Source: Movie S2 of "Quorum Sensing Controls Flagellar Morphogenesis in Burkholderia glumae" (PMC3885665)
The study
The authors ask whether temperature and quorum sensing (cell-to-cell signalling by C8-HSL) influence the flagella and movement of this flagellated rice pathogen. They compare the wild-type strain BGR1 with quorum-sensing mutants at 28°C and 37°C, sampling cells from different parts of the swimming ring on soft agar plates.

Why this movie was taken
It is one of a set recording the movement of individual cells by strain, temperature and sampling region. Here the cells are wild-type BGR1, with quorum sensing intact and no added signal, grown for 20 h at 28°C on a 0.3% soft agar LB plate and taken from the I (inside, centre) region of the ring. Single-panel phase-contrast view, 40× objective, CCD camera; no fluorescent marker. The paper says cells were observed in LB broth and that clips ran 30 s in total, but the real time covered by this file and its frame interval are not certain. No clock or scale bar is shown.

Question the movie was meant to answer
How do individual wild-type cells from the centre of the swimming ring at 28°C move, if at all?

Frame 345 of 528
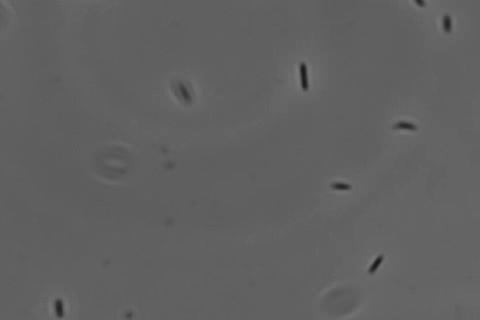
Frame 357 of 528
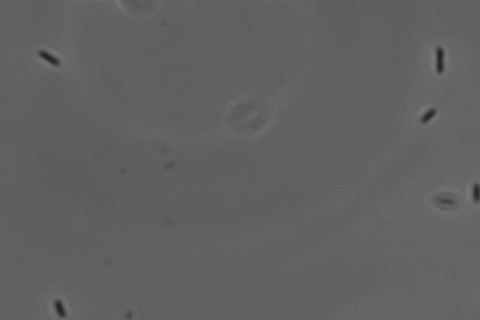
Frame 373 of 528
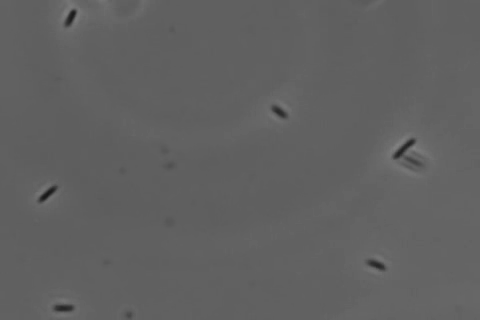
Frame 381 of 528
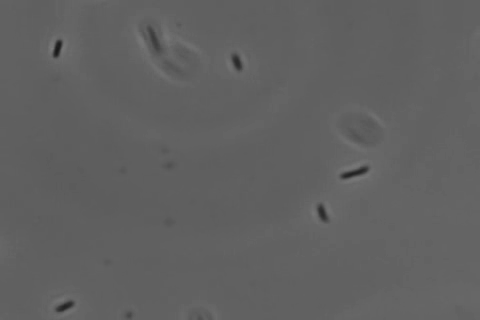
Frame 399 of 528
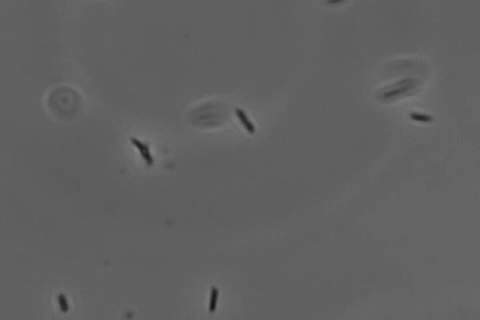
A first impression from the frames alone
A slow, left-bending swimmer tips end-on and leaves the glass: candidate pulled or flagellum-wrapped swimming. Frames: this rod goes against the right-hand rule, bending to its own left, and covers clearly less ground per frame than the right-circling rods. Around frames 391-399 its core shortens to a dot inside widening rings, as if its axis tips away from the focal plane; a blurred disc then continues along the path. Established: swimmers pulled by a leading flagellum curve the opposite way beside a wall, and hydrodynamic theory predicts that pullers tend to point normal to walls. An insect-symbiont Burkholderia has been reported to swim with flagella wrapped around the body. Inference: low speed, left bend and tipping together fit a second swimming mode in B. glumae, though one cell could combine them by chance.

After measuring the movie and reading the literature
Slow bacterium bends left and leaves the glass
One slow rice-pathogen cell bends left and swims out of focus, and left-bending tracks in this one movie are slower than right-bending ones, but slow cells as a group show no significant preferred turn, so weak swimmers turning at random remain the likelier explanation over a second way of using the flagella.

Two tests that the proposed second mode needs could not be run: seeing the flagella, and catching one cell that switches speed and handedness together. A third, whether slow cells as a class bend left, came out not significant: 6 right, 9 left.

The cell itself is real. A short rod enters at the top left at frame 364, swims at 3 to 4.5 pixels per frame while most make about 9, and bends left by 85 degrees over 20 frames. It then fades: its core shortens to a dot at frames 398-399, followed by an elongated ring and a drifting disc. End-on is overstated. The cell has stopped bending before it fades, the ring is soon elongated along the path, and cores shorten in right-benders and straight cells too.

The first reader asked whether left-benders are slower. In this movie they are: 16 left tracks, median 5.6, against 35 right, 8.9 pixels per frame. The link survives merging of tracks that could be one returning cell under two rules, and fails under the loosest (5 against 9, p=0.11).

That does not establish a second mode. Fast runs follow the right-hand rule, 19 to 3. Slow runs have a mean turn not different from zero. If slow cells merely wander, left-benders must be slow on average, because few fast cells bend left. Slow cells have noisier headings and wobble more. Left-benders do leave focus more, 7 of 13 against 4 of 30, but the excess is in fast cells: slow left 4 of 9, slow right 2 of 6. So slow, left and leaving do not form a demonstrated package.

Some results favour a second mode. After merging, slow runs lean left 8 to 3. A bend of 85 degrees is uncommon: 5 of 48 slow runs elsewhere reach it in their most-turning window, none in their first 20 frames.

The link appears in none of five other movies, but none shows the fast right bias that proves wall coupling.

Precedents pull apart. P. putida pullers bend left but are not slower; wrapped cells are slow but unbiased. The slow mode of H. pylori does circle the opposite way. Wrapping varies among Burkholderia relatives. The paper plots undirected two-second paths and flagellar counts from none to about five per cell, without linking them to speed. My reading, about 70%: a known wall effect in fast cells plus a disordered slow fraction. The association is seen; the cause is inferred.

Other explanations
(1) Slow pulled swimming, flagella leading (about 18%). For: left bend with low speed; H. pylori pullers are slower and circle the other way (PMC7834020); P. putida pullers bend left and are rarely seen near glass (PMC5711944). Against: P. putida pullers are not slower than pushers; slow cells have no significant left turn; focus loss excess is not in the slow cells; no reversal passed the filter in this movie.
(2) Flagella wrapped round the body (about 7%). For: wrapped P. putida swim about half as fast; some Burkholderia relatives wrap (PMC12820085). Against: wrapped P. putida had no curvature bias and were mostly straight, so wrapping predicts slow, not slow and left. A pull/wrap mixture is not excluded.
(3) Tracking or counting artefact (about 5%). The target is unambiguous by eye. The population link survives two of three merging rules and fails the loosest. The end-on look is partly defocus of a short rod.

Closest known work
Nearest: PMC7834020 (passages opened), H. pylori near glass: clockwise tracks always faster than counter-clockwise, mean ratio 1.6, used to assign pusher and puller. Same: speed-handedness link (8.86/5.59 is about 1.6). Differs: shown within single reversing cells; here only between cells.
PMC5711944 (passages opened), P. putida with polar tuft, flagella labelled: pushers right, pullers left or straight and rare at glass, no speed difference between them; wrapped about half as fast, no curvature bias. Slow and left are separate modes there.
PMC12820085 (passages opened): wrapping compared in 13 Burkholderia sensu lato and allied species; B. anthina does not wrap; 'glumae' not found in the text.
PMC5155295 (abstract only): P. aeruginosa near-surface tracks classed by speed and curvature.
Left as new: only that a speed-handedness association appears across wild-type B. glumae tracks in one movie. No single-cell swimming-mode study of this species was found.

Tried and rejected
Mode switching in one cell: no sharp reversal passed the filter in this movie; S1, S3, S4, S7 and S8 have 10-19 each, with speed ratios going either way and no consistent handedness flip in those listed. Two automatic followers of the defocused target failed; its late path and ring shape rest on visual inspection. Track 98, a candidate switch, was slow before and after its turn. Cell length does not explain speed (rho 0.07, p=0.52). The overall left excess in focus loss was dropped as support for a slow puller once split by speed.

